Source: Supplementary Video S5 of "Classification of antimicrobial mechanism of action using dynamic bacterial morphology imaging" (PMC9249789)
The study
The authors film single Bacillus subtilis cells stained with a membrane dye and a nucleoid dye, and test whether changes in cell morphology over time can be used to classify antimicrobials by the process they target (cell membrane, cell wall, protein, DNA or RNA).

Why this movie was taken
It is one of six matching movies, a 1% DMSO control and one antimicrobial from each class. Here live B. subtilis strain 168 on an LB agarose pad is treated with moxifloxacin (DNA class) at 2.5 times the minimum inhibitory concentration. Red is FM4-64 (cell membrane); green is SYTO-9 (nucleoid). Single panel, spinning disk confocal, maximum projection of a 3 µm z-stack. One frame every 3 min for 60 min; clock top left is hh:mm:ss. The legend says the drug was added after 6 min (methods: after the second image), so the earliest frames are untreated. The scale bar is unlabelled in the movie; it is 5 µm in the corresponding figure.

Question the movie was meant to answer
How do cell length, the membrane, and the nucleoids' length, shape, spacing and brightness behave over time after moxifloxacin is added?

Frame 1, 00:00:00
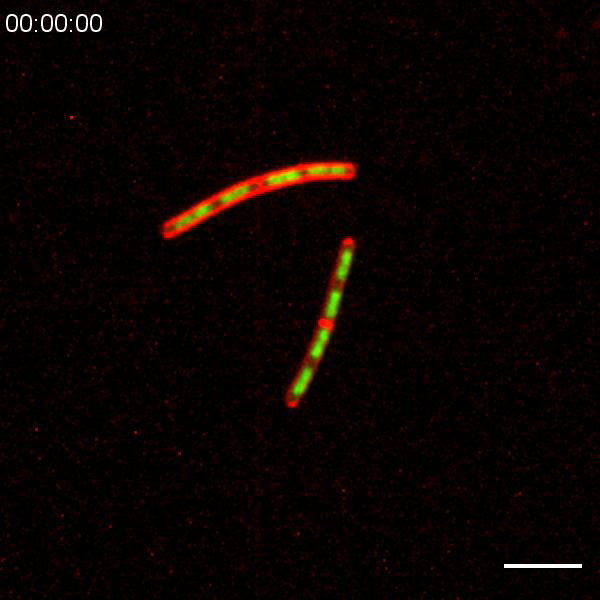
Two live *Bacillus subtilis* chains are growing undrugged on the pad, giving the baseline for both. FM4-64 inserts into the plasma membrane and outlines each rod and its cross-walls, while SYTO-9 binds nucleic acid and mainly reports the nucleoids. In normal growth, the rod elongates while its chromosome is copied and the sister copies are pulled apart, and FtsZ then builds a septum in the DNA-free gap between them. Replication and separation depend on DNA gyrase and topoisomerase IV, which relieve supercoils and unlink sister chromosomes. From other work, moxifloxacin traps these enzymes on cut DNA, stalling forks and producing double-strand breaks that trigger the SOS response, which blocks division. The experiment asks how nucleoid shape and spacing, and cell length, register that damage.

For now, segregation looks healthy, and both chains have recently divided. The lower, about 11.5 µm long, carries a strong FM4-64 band at its middle, so it is two joined daughters of about 5.7 µm, each with two compact, well-separated nucleoids. The upper, about 13 µm, is also crossed at its middle by a thinner FM4-64 band in a DNA-free gap, so it too is two daughters, of about 6.9 and 6.4 µm, each with two nucleoid masses, some bilobed and probably mid-segregation. Its membrane stains about twice as strongly while SYTO-9 is similar, so brightness is best compared within each chain over time.

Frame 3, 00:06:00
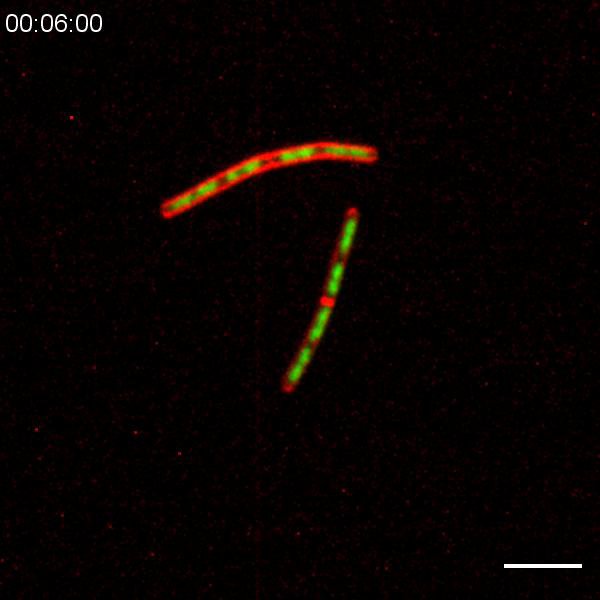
Both chains are still growing, as expected for cells that are untreated or have only just met moxifloxacin. The upper one lengthens from about 13 to 14.5 µm and the lower from about 11.5 to 12.5 µm. That is 8–9% in 6 min, a doubling time near 50 min, so wall synthesis and membrane supply are keeping pace. Chromosomes also appear to be segregating: in the upper chain's daughter farther from the lower chain, both nucleoids now look more clearly two-lobed, probably sister chromosomes moving apart, and the nucleoid at the lower chain's free pole begins to do the same. The DNA-free gaps between nucleoids stay clear.

The cross-walls already present at the start persist at the middle of both chains, and the daughters stay joined. Neither half of either chain has gained a convincing new septum.

The legend and methods leave the exact moment of dosing unclear, but any exposure is at most about 3 min, and no nucleoid damage is evident. These lengths and spacings remain the baseline; the small staining changes are not yet a drug response.

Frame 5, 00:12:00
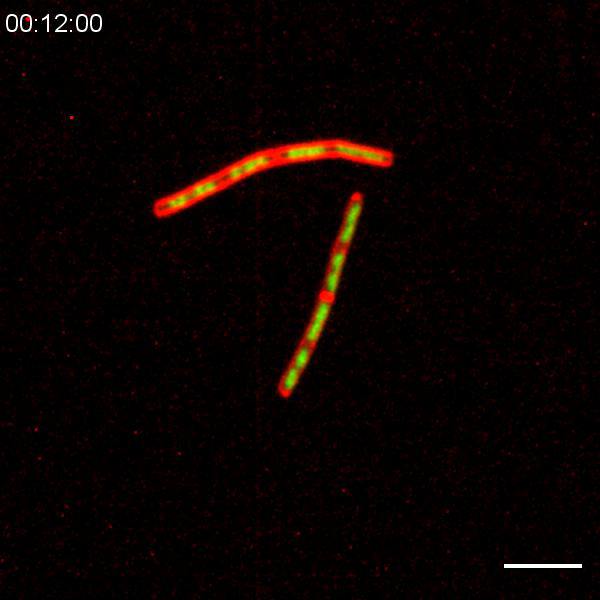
Growth continues at least at its pre-drug pace, so moxifloxacin, now present for roughly 6 to 9 minutes, has not visibly slowed wall synthesis or membrane supply. The upper chain goes from about 14.5 to 16 µm and the lower from about 12.5 to 14 µm, each near 12% in 6 min. This fits a drug that hits DNA: existing mRNAs and proteins can sustain elongation even if forks are already stalling, which cannot be seen here.

The chromosomes still lie as several separate masses spaced along each chain, with no collapse or merging. In each lower daughter, one nucleoid splits into two lobes, first the one at the free pole and then the one just across the central septum from that daughter, while its partner stays a single mass. FM4-64 is faintly stronger in the gap between each lower daughter's two original nucleoids, perhaps early division sites, but no new cross-wall is certain.

FM4-64 brightens in both chains, but only at 12 min and over sidewalls and septa alike, so focus or dye supply is likelier than a membrane response. Total SYTO-9 per chain does not fall; it rises as the cells grow, so there is no sign of DNA loss.

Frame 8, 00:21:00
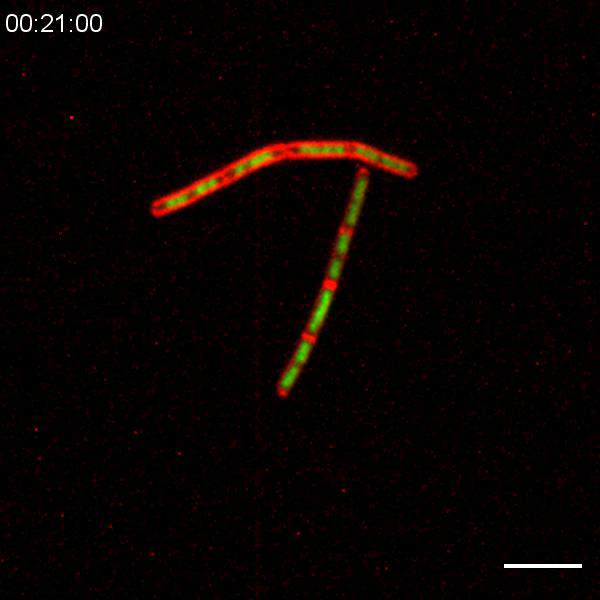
All four daughters, two in each chain, carry out another septation despite 15 to 18 minutes in moxifloxacin. In the lower chain, the faint FM4-64 signals between nucleoids become cross-bands, clear by 18 min in the daughter toward the free pole and weaker in the other, so the earlier suspected division sites were real. In the upper chain, beyond its old central septum, a band crosses the far half by 18 min and another crosses the near half, at the bend, by 21 min. Septal wall synthesis was probably already committed: in *B. subtilis* the SOS inhibitor YneA blocks septal wall synthesis without removing the division machinery [PMC13396833], and it needs time to accumulate.

Elongation eases slightly: the chains reach about 18 and 15.5 µm, a gain near 12% in 9 min where the earlier pace predicts 14% or more.

The nucleoids remain separate, and the new septa lie in DNA-poor gaps. In each lower daughter, one nucleoid's two lobes have moved farther apart while the other stays a single elongated mass, perhaps reflecting uneven segregation. SYTO-9 dims in the daughter nearest the upper chain but not in its sister; dye entry or focus could explain that as well as damage. The FM4-64 brightening seen at 12 min has reversed, so it was not a lasting membrane response.

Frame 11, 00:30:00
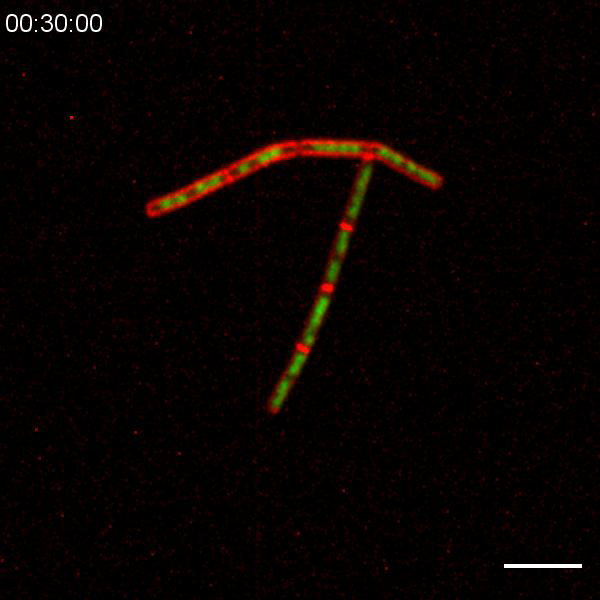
Division sites already under way are being completed, while no new cross-band forms inside the young compartments. In the lower chain, the weaker septum, in the daughter nearest the upper chain, strengthens from a faint band to one as bright as the older cross-walls, showing that SOS or other damage has not stopped septation here, 24 to 27 minutes after dosing. The chain is now four joined compartments of about 4–5 µm. The upper chain's far-half septum strengthens too and its near-half septum remains at the bend, so it also has four compartments, of about 5 µm.

Elongation continues at the eased rate: the chains reach about 20 and 17.5 µm, again near 12% in 9 min. The lower chain's growing tip now meets the upper chain beside the near-half septum.

The nucleoids have neither merged nor collapsed, and separation continues where it had begun. The paired masses in the lower chain's second compartment from the contact and in its free-pole compartment now span about 3.5 and 3.8 µm, up from 3.0 and 3.3, with a deep gap between them. The first and third compartments hold elongated masses; in the third, a faint notch sets off a smaller lobe toward the free pole. Normal asynchrony or slowed unlinking could explain the difference. SYTO-9 per unit length is falling, partly because the cells are growing around their DNA.

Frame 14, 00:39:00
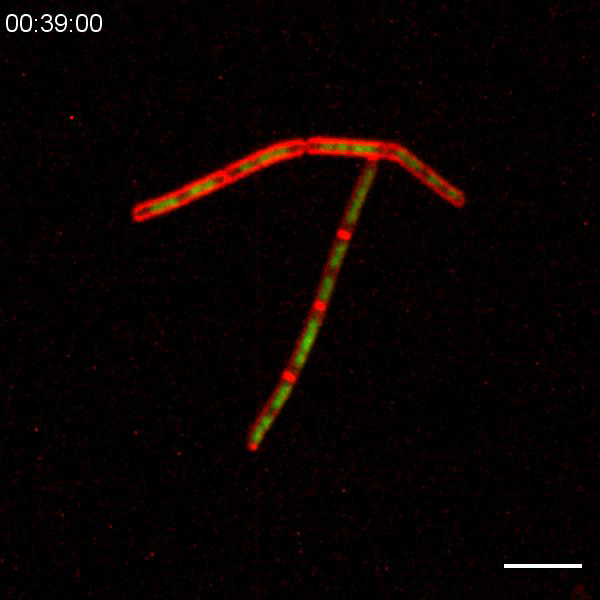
Both chains keep growing strongly after 33 to 36 minutes in moxifloxacin, so the drug has still not stopped wall or membrane synthesis. The upper reaches about 23 µm and the lower about 20 µm, a gain near 15% in 9 min; this is close to the pre-drug pace, so the easing I suggested earlier was not sustained.

In the upper chain, the membrane outline pinches inward at the central septum, probably as autolysins split the cross-wall and shape new poles. Its two newer septa persist without such a pinch, the near-half one close to the contact with the lower chain.

The lower compartments, now about 5 µm, form no new cross-walls, but their parents septated nearer 7–8 µm, so this does not yet show SOS-blocked division. Paired nucleoids keep moving apart in the second compartment from the contact and in the free-pole compartment, where the pair now spans about 4.4 µm. The third compartment's mass stays near 3.2 µm and undivided while its cell lengthens from about 4.2 to 4.9 µm, and the first is elongated and poorly resolved. That could reflect uneven replication or unlinking, but SYTO-9 keeps dimming, which limits that reading. FM4-64 brightens briefly over both chains, as at 12 min, so this is again no specific membrane response.

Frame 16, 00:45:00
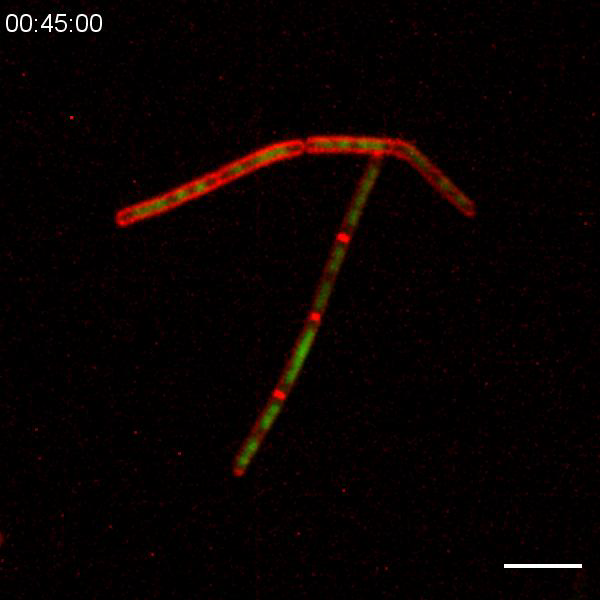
Both chains keep elongating at the pre-drug rate after 39 to 42 minutes in moxifloxacin: the upper reaches about 25.5 µm and the lower about 22.5 µm, each near 10% in 6 min. Wall synthesis is therefore still not limited by any DNA damage.

Chromosome separation now clearly differs between sister compartments of the lower chain. In the second from the contact and in the free-pole compartment, SYTO-9 marks two masses whose DNA-poor gap has deepened steadily. The third holds one continuous nucleoid, stretched from about 3 to 3.7 µm without splitting, and the first is elongated with only shallow notches. Blocked unlinking or stalled replication could cause this, as could normal asynchrony. The upper chain's compartments all hold lobed or split nucleoids, but unevenly: the one between the far-half and central septa carries a small body beside a larger mass.

The lower compartments, now about 5.5 µm, gain no cross-wall, still below their parents' division length; the upper ones, about 5.5–7 µm, gain none either. The upper chain's central poles look rounder and more separate, so daughter separation continues. SYTO-9 dims further in most compartments, while the third lower one holds its signal and stays brightest.

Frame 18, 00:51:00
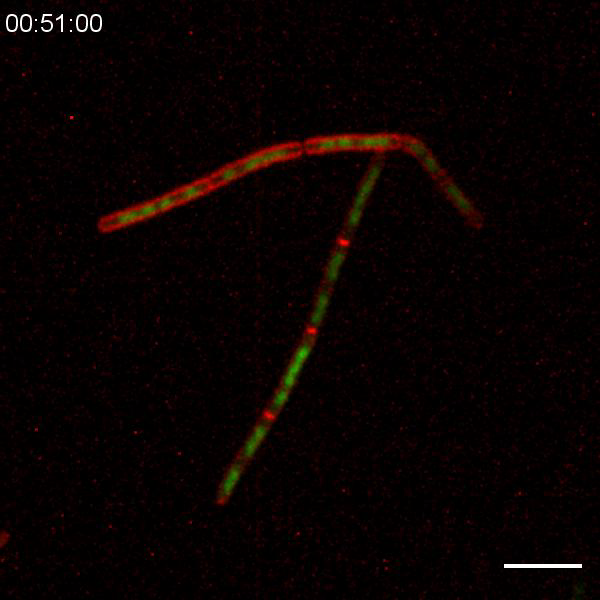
The single nucleoid in the third compartment of the lower chain becomes lobed at 51 min, as it was faintly at 30 min, which weakens the idea that moxifloxacin had fully blocked chromosome separation there. SYTO-9 marks a stretch of about 4.2 µm, up from 3.7, with a smaller lobe partly pinched off toward the free-pole compartment. Residual topoisomerase IV activity could allow this, but so could a growing cell stretching still-linked DNA, and one frame does not show a lasting split. The second and free-pole compartments keep two distinct masses, about 5 µm end to end, while the first stays near 4 µm and poorly divided.

Growth still runs near 10% in 6 min, 45 to 48 minutes after dosing, with the upper chain at about 28 µm and the lower about 25 µm. The lower compartments reach about 6.1–6.4 µm without new cross-walls, so they are approaching, but have not passed, their parents' 7–8 µm division length. The upper chain's central poles remain distinct but aligned. FM4-64 fades at both septa and sidewalls, so bleaching or focus is likelier than septum loss.

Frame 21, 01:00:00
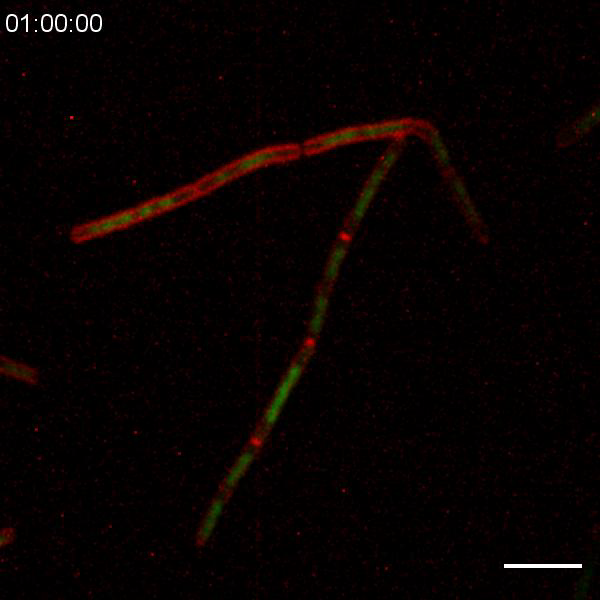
Elongation still outlasts any DNA damage after 54 to 57 minutes in moxifloxacin: the upper chain reaches about 32 µm and the lower about 29 µm, each gaining about 16% in 9 min, at least the pre-drug pace. The joined lower compartments bend at the septum between the second and third, probably because growth compresses the chain against its neighbour.

The third compartment's nucleoid is again one continuous rod of about 4.1 µm, so the lobing at 51 min did not lead to separation. Its cell grew from about 6 to 7.3 µm with no matching gain in nucleoid length, so its DNA-poor ends widened from about 1 to 1.5–1.8 µm, as stalled replication or unlinking would predict. The first compartment's mass lengthens to about 4.8 µm and is notched near the contact end, without a DNA-free gap, while the other two keep paired nucleoids.

The lower compartments, now about 7.2–7.3 µm, enter their parents' septation range without a clear new cross-band, and the upper ones, about 7.3–9 µm, show none either. SOS-delayed division is therefore plausible but not proven here, since fading FM4-64 could hide a faint band. No nucleoid collapses, and SYTO-9 dimming remains ambiguous.

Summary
*Bacillus subtilis* elongates by wall synthesis while topoisomerases let its chromosomes replicate and separate, and FtsZ-driven septa form in DNA-poor gaps. Moxifloxacin is known to trap those topoisomerases on cut DNA.

Before dosing (0–6 min), both chains grow, and each is already two daughters joined at a central septum. Growth then continues: the upper chain lengthens from about 13 to 32 µm by 60 min and the lower from about 11.5 to 29 µm, an average doubling time near 45 min, with slight easing between 12 and 30 min. The matching DMSO movie grows no faster. All four daughters septate again between 12 and 30 min, probably at already committed sites, giving four compartments per chain. The upper chain's central septum pinches into rounded poles by 39–45 min.

No clear new septum then forms in either chain by 60 min, when lower compartments are about 7.2–7.3 µm and upper ones about 7.3–9 µm. In a DMSO chain of similar starting length, all four compartments septate once more by 51 min, at about 6.5–7.5 µm. Division is thus probably delayed while growth goes on, as expected if SOS induces YneA, which blocks septal wall synthesis [PMC13396833]; no reporter here shows SOS.

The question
The movie answers this partly. Chain length rises steadily (0, 30, 60 min). Compartments only reach their parents' division length, but at 60 min they are nearly twice the roughly 4 µm of the DMSO chain, suggesting early filamentation. The membrane stays continuous; FM4-64 fluctuates in both chains together (12, 39 min) and fades late. Similar fluctuations occur in DMSO at other times, so they are not a drug response.

Nucleoids lengthen without collapsing. In the third lower compartment, one goes from about 3 to 4 µm between 39 and 48 min, then stops lengthening and stays single, apart from lobing at 51 min, while DNA-poor ends widen. Others separate, so spacing is uneven (45, 60 min), whereas the DMSO chain keeps short, regularly spaced masses. After mitomycin C, most long *B. subtilis* cells likewise hold one elongated, unsegregated nucleoid, though many cells still complete replication [PMC7547420]. Total SYTO-9 roughly halves between 12 and 60 min, while in DMSO it does not fall. Less DNA synthesis or dye uptake could explain this, but focus loss contributes. Two treated chains cannot establish a drug-class signature.

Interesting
1. Early nucleoid shape seems to predict later separation. In each lower daughter, the nucleoid that looks two-lobed at 12 min gives the paired nucleoids at 60 min; its partner never resolves into two. Replication stage at dosing may decide the outcome. Confidence is moderate, with only four lineages. Test by labelling origins, termini and replisomes, and dosing synchronised cells.

2. Both central septa are present at 0 min, yet the upper one splits into poles while the lower stays a single bright band, with only a bend there at 60 min. The upper septum may simply be older, or the chains may differ in autolysin expression, which SigD controls along with chaining [PMC13277317]. The difference is clear, its cause speculative. Test with a *lytF* reporter and in *sigD* mutants.

3. The upper chain's FM4-64 is about twice the lower's throughout, although SYTO-9 starts similar. The third lower compartment keeps about 80% of its 12-min SYTO-9 at 60 min, while its neighbours lose about half. Dye entry, efflux or DNA content could differ. Confidence in a biological cause is low, since depth affects brightness. Test with a HU-GFP nucleoid label and single-dye controls.

